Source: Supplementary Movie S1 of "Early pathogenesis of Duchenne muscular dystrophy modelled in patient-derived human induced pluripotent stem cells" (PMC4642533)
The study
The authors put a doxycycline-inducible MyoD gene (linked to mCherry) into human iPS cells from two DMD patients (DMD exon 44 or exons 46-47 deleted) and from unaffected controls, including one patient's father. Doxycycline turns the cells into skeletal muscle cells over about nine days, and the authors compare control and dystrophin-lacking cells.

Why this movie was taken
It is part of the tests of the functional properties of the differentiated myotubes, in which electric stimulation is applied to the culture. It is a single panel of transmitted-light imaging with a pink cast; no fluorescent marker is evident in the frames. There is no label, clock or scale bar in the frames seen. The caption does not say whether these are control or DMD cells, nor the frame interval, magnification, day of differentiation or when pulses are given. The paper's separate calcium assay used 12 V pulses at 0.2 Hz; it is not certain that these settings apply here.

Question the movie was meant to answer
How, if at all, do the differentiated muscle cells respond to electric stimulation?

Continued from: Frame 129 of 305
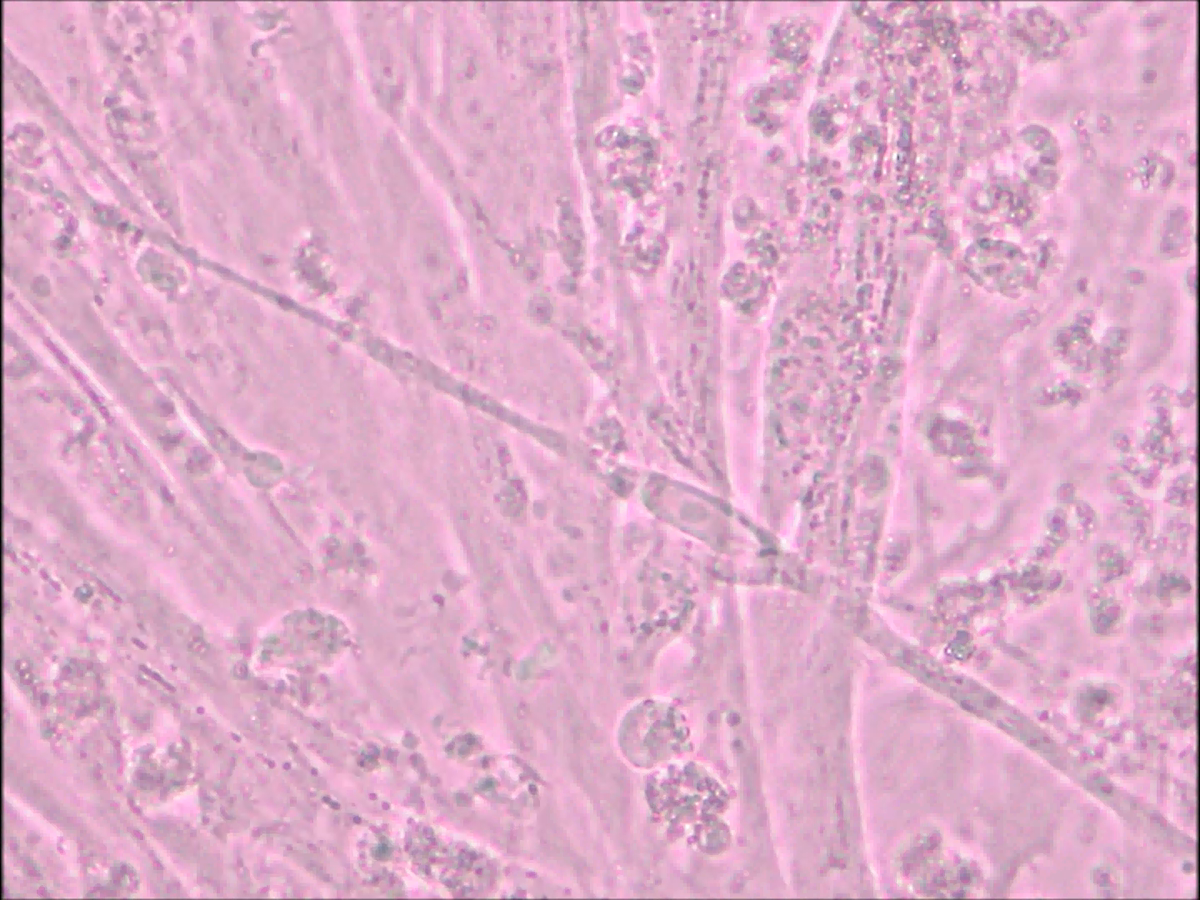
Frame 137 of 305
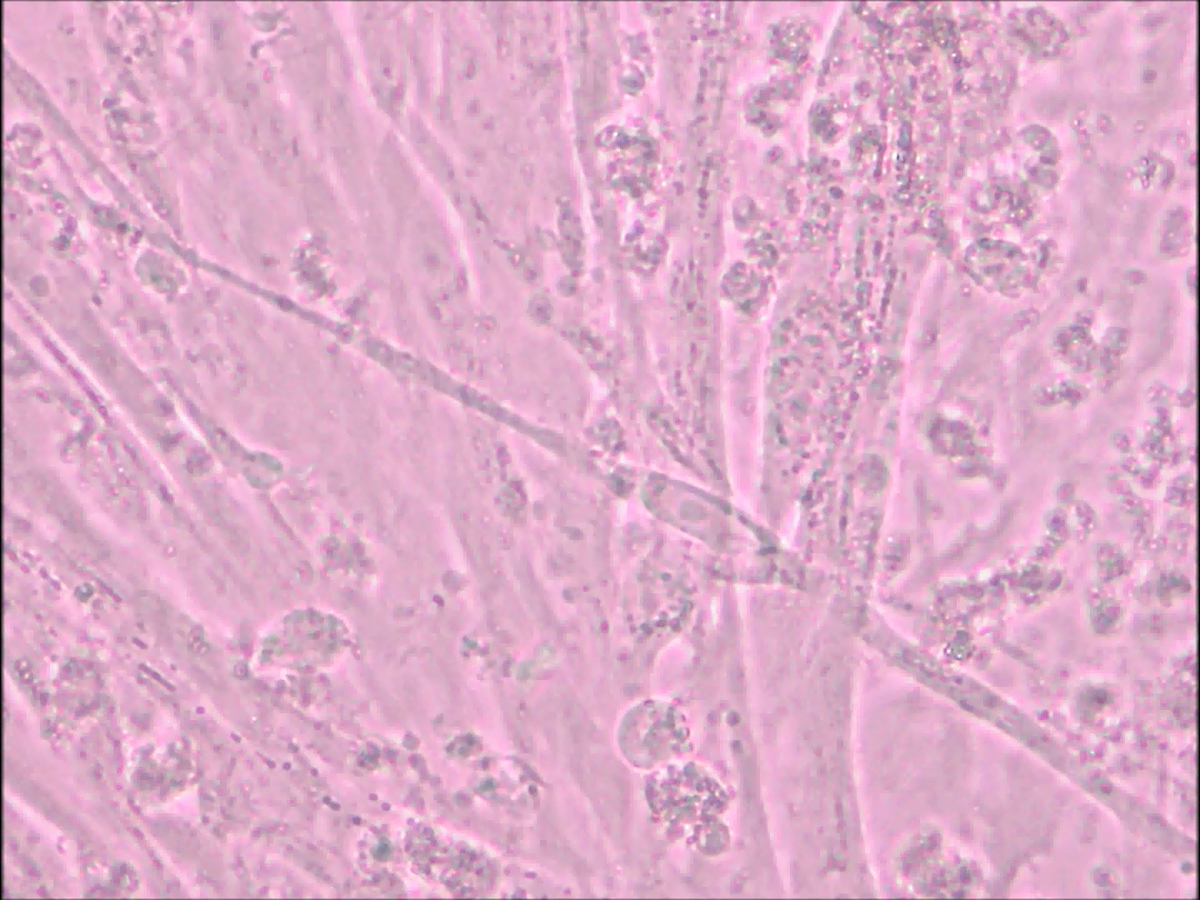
The parallel myotubes reach the peak of their contraction and begin to let go, while the other groups relax. The slender cell's swollen body is drawn a little farther by about frame 135, to a total of roughly a fifth of its own width, and has started back by frame 137. The nucleus-like bodies in the broad myotube and the surrounding dying cells follow the same course.

The broad cell beneath the junction returns to rest over frames 133 to 137, and the crossing cells begin to release at 137. The long fibre's nuclear swelling is drawn slightly toward the parallel myotubes, so tension crosses the culture through attached cells.

The parallel myotubes thus relax later than the broad cell. Slower calcium reuptake, typical of immature muscle, or a longer calcium release could explain this. A pull that rises abruptly and then eases fits muscle contraction, not stage drift, since the far side of the culture does not move.

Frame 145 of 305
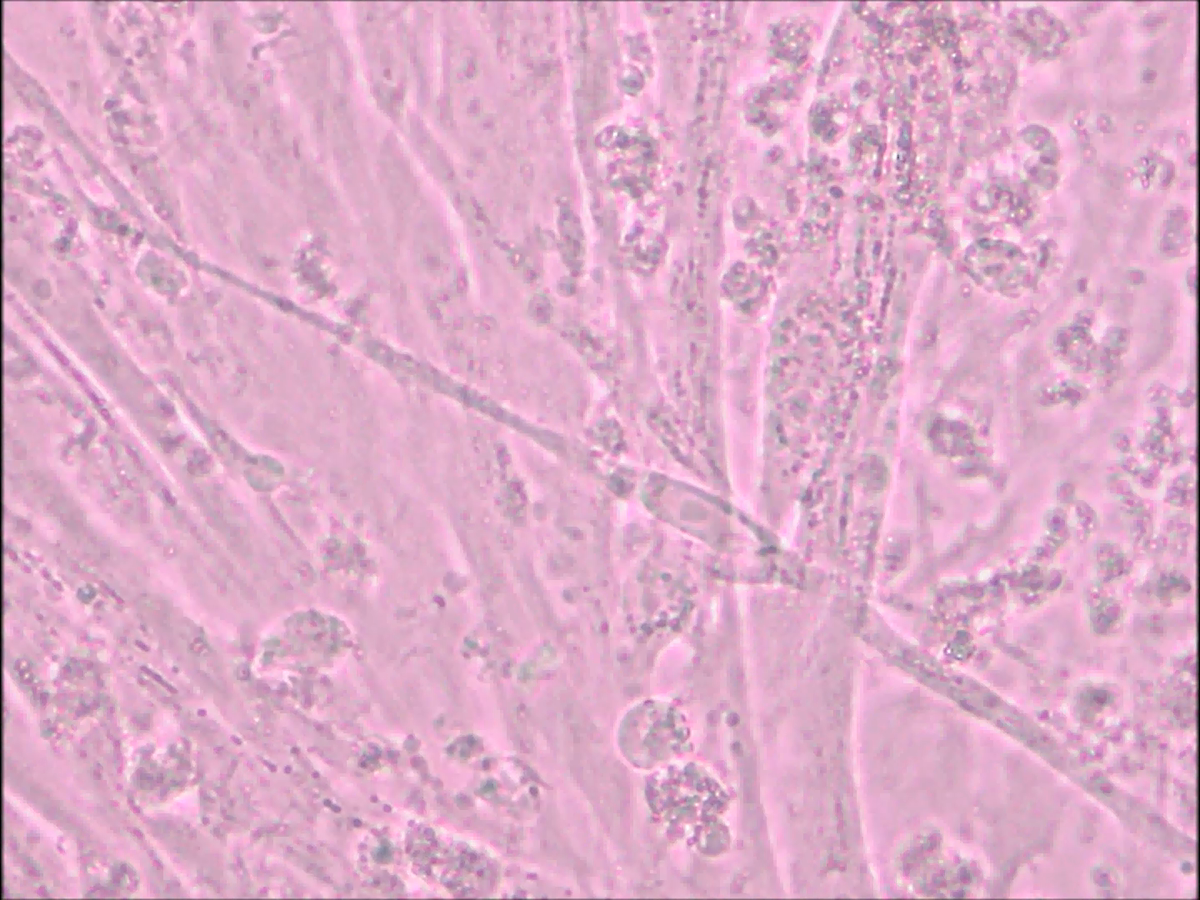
The parallel myotubes relax gradually. The slender cell's swollen body, the nucleus-like bodies in the broad myotube and the neighbouring dying cells slide back along the fibre axis, away from the near edge of the field, in similar steps at frames 141 and 145. By frame 145 the swollen body is about halfway back. The crossing cells also finish most of their release, so the long fibre straightens, while the broad cell beneath the junction stays at rest.

The direction is opposite to the pull at frame 129, as it should be when cross-bridges detach and stretched attachments restore cell length. The spread over several picture updates argues against a fresh contraction from the other end, which would be expected to start abruptly.

This relaxation is clearly slower than that of the broad cell, which returned within about twelve frames. Less sarcoplasmic reticulum or SERCA in these cells is a plausible cause, though calcium itself is not seen.

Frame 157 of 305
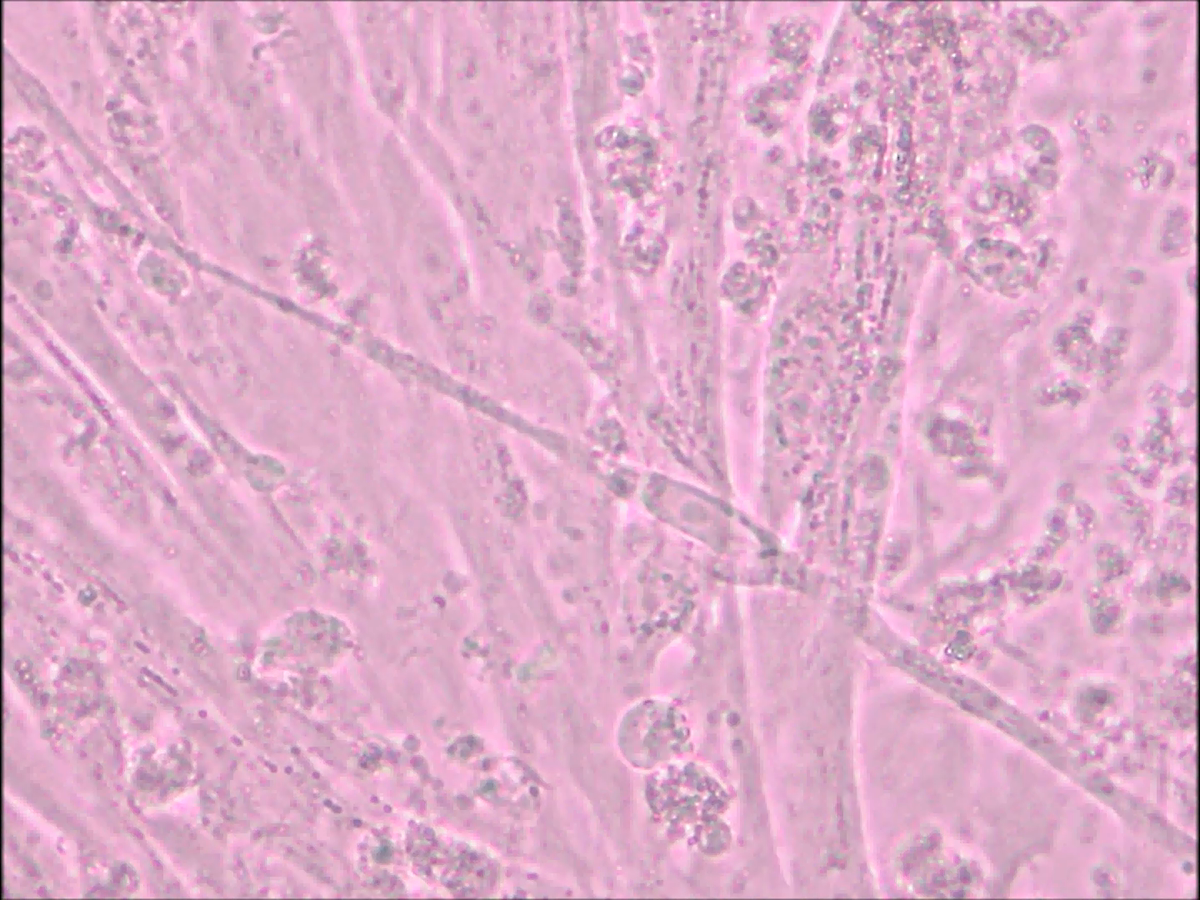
The broad cell beneath the junction twitches for the sixth time while the parallel myotubes are still relaxing. At frame 153 the junction and the granule-rich myotube are again drawn toward it, 32 frames after the previous onset, and they hold that position to frame 157. The crossing cells do not join, so the long fibre is not bowed, in keeping with their pattern of responding to every second event.

The slender cell and broad myotube keep creeping back toward resting length, apart from a slight tug on the swollen body as the broad cell shortens. They do not contract again themselves. An event that drives the broad cell every time therefore fails to drive these myotubes, either because they need longer to recover calcium stores or excitability, or because their earlier contraction was spontaneous.

The broad cell's unbroken rhythm is the best evidence so far for a paced response.

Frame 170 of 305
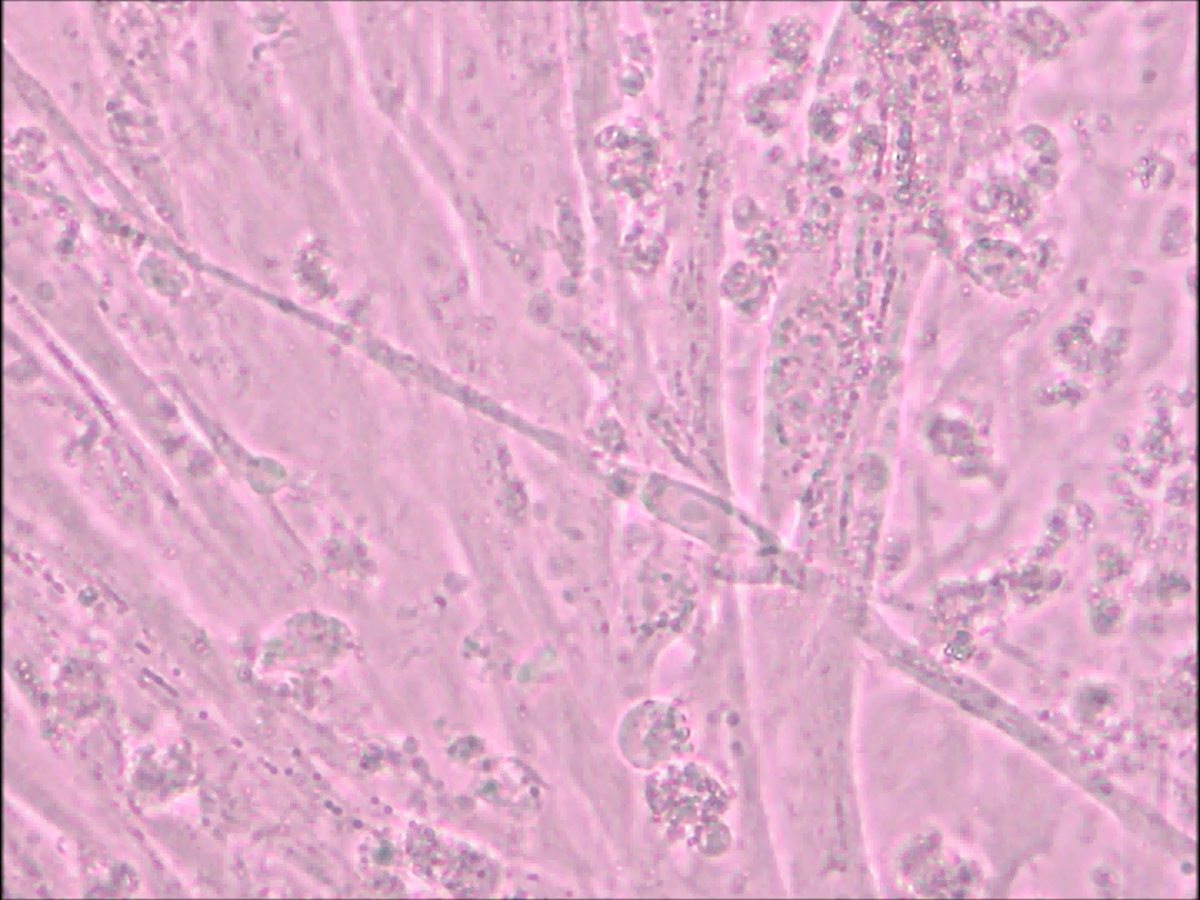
The broad cell beneath the junction relaxes from its sixth twitch. The junction and granule-rich myotube slide back between frames 161 and 169. The streaks in the broad cell fade with its tension, which supports the reading that they are folds or filament bundles sharpened by compression.

The parallel myotubes are in the slow tail of their own relaxation. The slender cell's swollen body and the nucleus-like bodies beside it continue to creep back along the fibre axis, now close to where they rested before frame 121. More than thirty frames of return, against roughly twelve to sixteen for the broad cell, shows that neighbouring cells in one culture differ strongly in how fast they unload. Calcium reuptake, sarcomere organisation and how stiffly each cell is anchored could all contribute, and the movie cannot separate them.

The crossing cells stay at rest, so no second group contributed to this twitch.

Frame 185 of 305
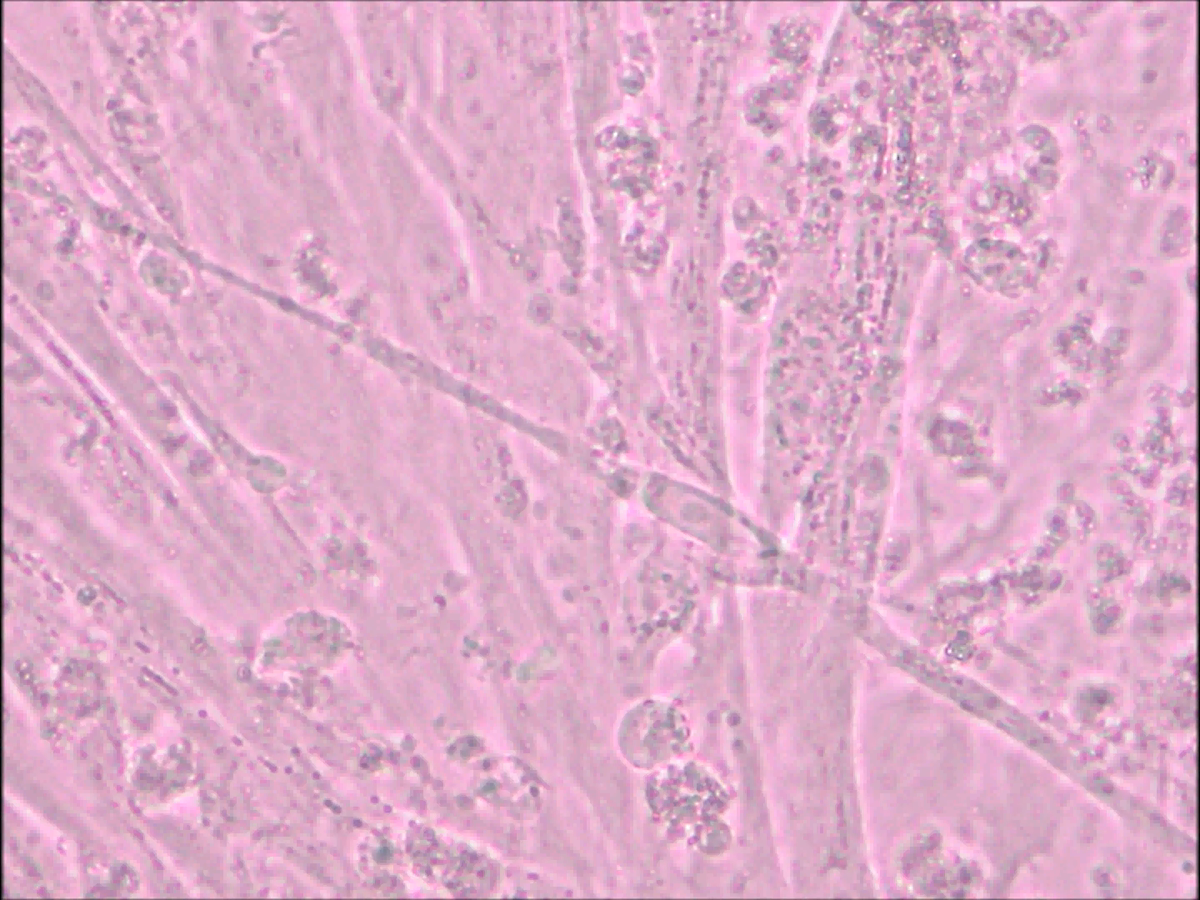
The cells come fully to rest and then the broad cell beneath the junction starts its seventh twitch. The parallel myotubes complete their long relaxation by about frame 177, regaining their earlier position, so the large contraction left no lasting shortening or loss of attachment.

At frame 181 the junction, the round body on the granule-rich myotube and that myotube itself are drawn toward the broad cell, 28 frames after the last onset. The oblique streaks in the broad cell sharpen at that moment. By frame 185 the crossing cells are also pulling the long fibre sideways, about sixty frames after their previous contraction.

The broad cell follows every event and the crossing cells every second one, always slightly after it. Such a fixed ratio is common when one excitable cell recovers fully between stimuli and another does not. It suggests a common timing signal, probably the pulses, though coupling between the cells could also hold them in step.

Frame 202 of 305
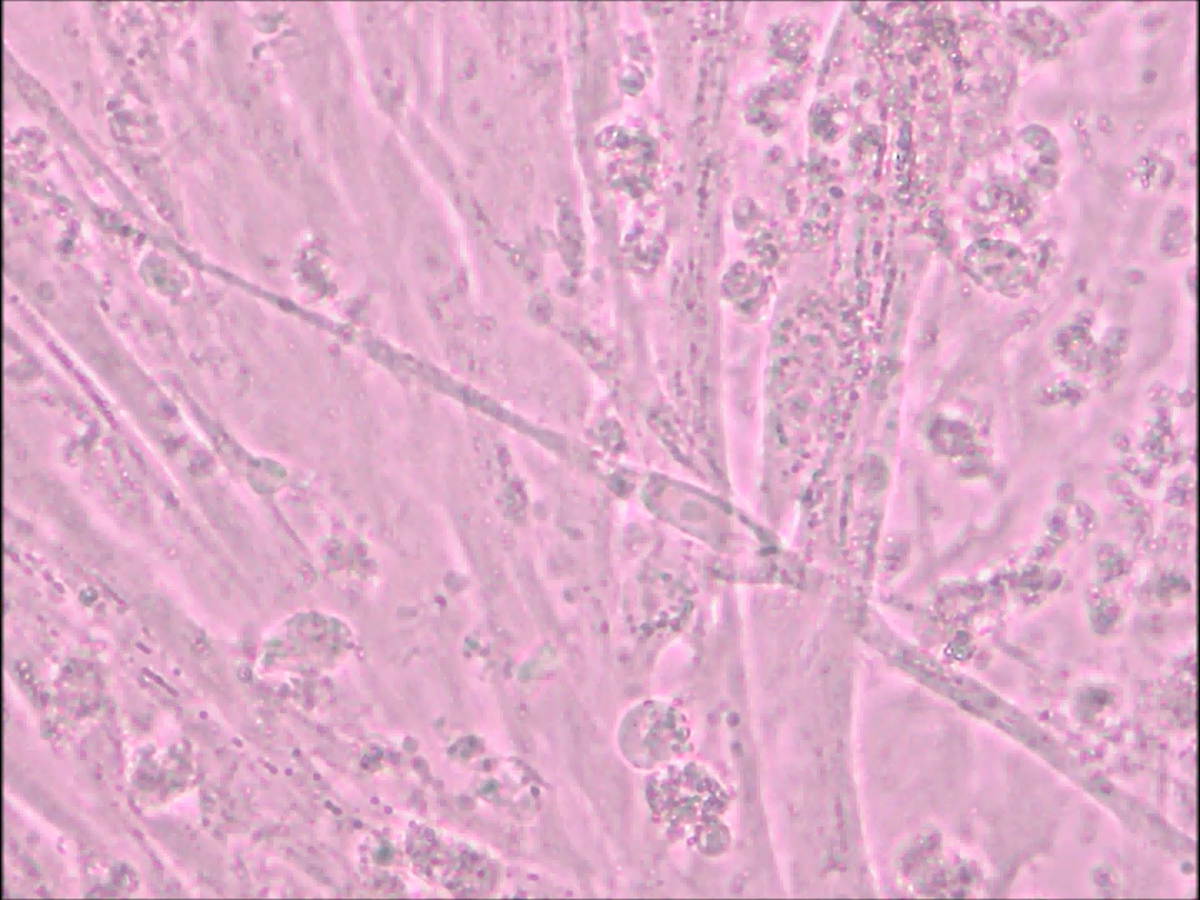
The broad cell and the crossing cells relax from their shared twitch. The crossing cells reach full pull at frame 189, bowing the long fibre by the same small amount as in their earlier contractions. The broad cell beneath the junction lets go over frames 189 to 197, and the crossing cells follow at 197 to 201.

The long fibre's nuclear swelling is not still: it had been drawn slightly toward the junction, and now moves slightly the other way as the crossing cells' pull outlasts the broad cell's. The fibre is thus tugged from both sides and shows no clear stroke of its own. The paired dying cells below are also tugged, by less.

The parallel myotubes move only slightly, far less than at frame 129, so they are again being dragged more than contracting. The nearly identical size of the crossing cells' repeated contractions suggests that they fire fully or not at all, without obvious fatigue.

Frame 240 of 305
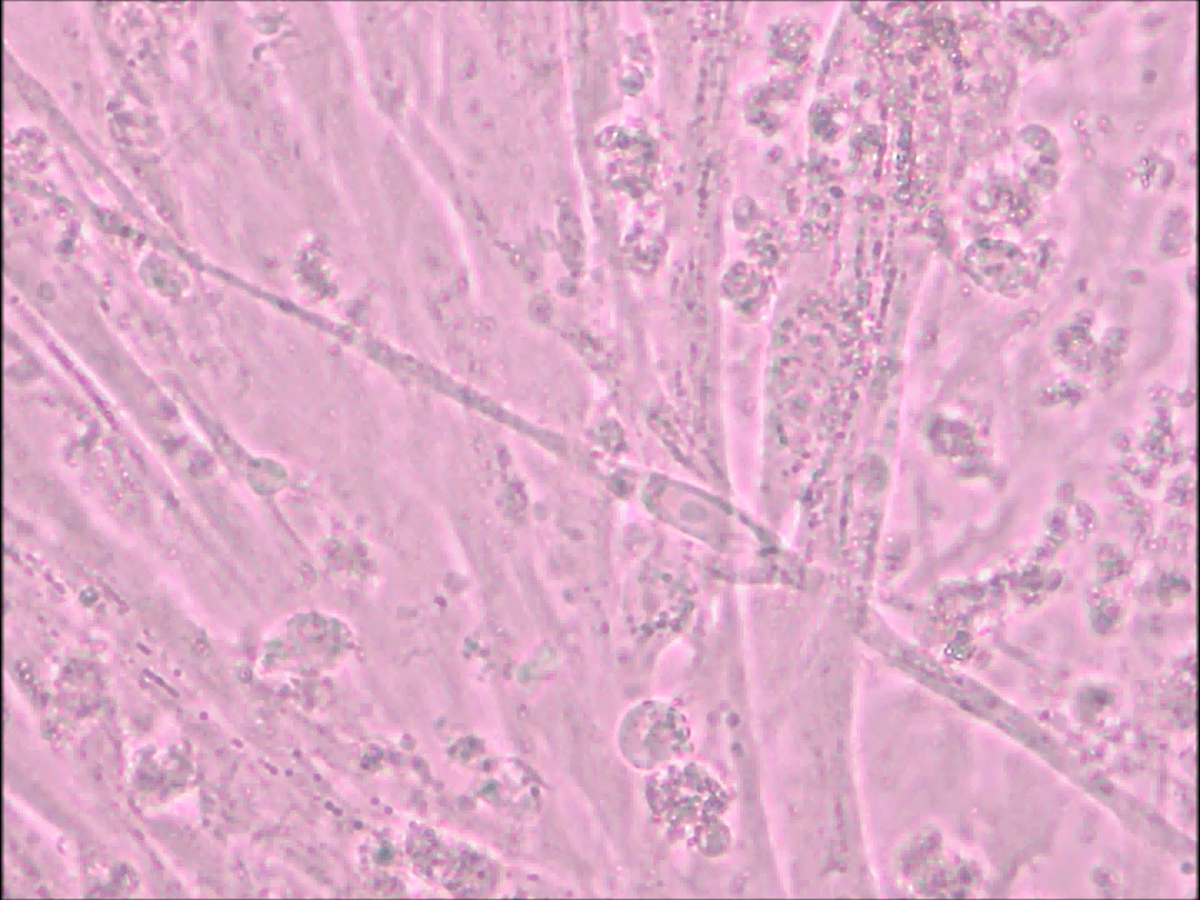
The broad cell beneath the junction twitches once alone in this interval. After the crossing cells finish relaxing, the junction and granule-rich myotube are drawn toward the broad cell at frames 209 to 213, hold briefly, and slide back from frame 221 to rest by about frame 230. The broad cell's streaks sharpen and fade with it. This is its eighth twitch, on the same interval of about thirty frames.

The crossing cells skip it, as they skipped the second, fourth and sixth, and the parallel myotubes do not contract. Everything is at rest by frame 240.

The rhythm of the broad cell now spans many cycles without a missed beat. Spontaneous contractions in cultured myotubes are often irregular, so this steadiness favours the pulses as the trigger. Without a pulse marker, or a period with the stimulator off, that remains an inference. The frames show repeated shortening, while the calcium release behind it is inferred from what is known of muscle.

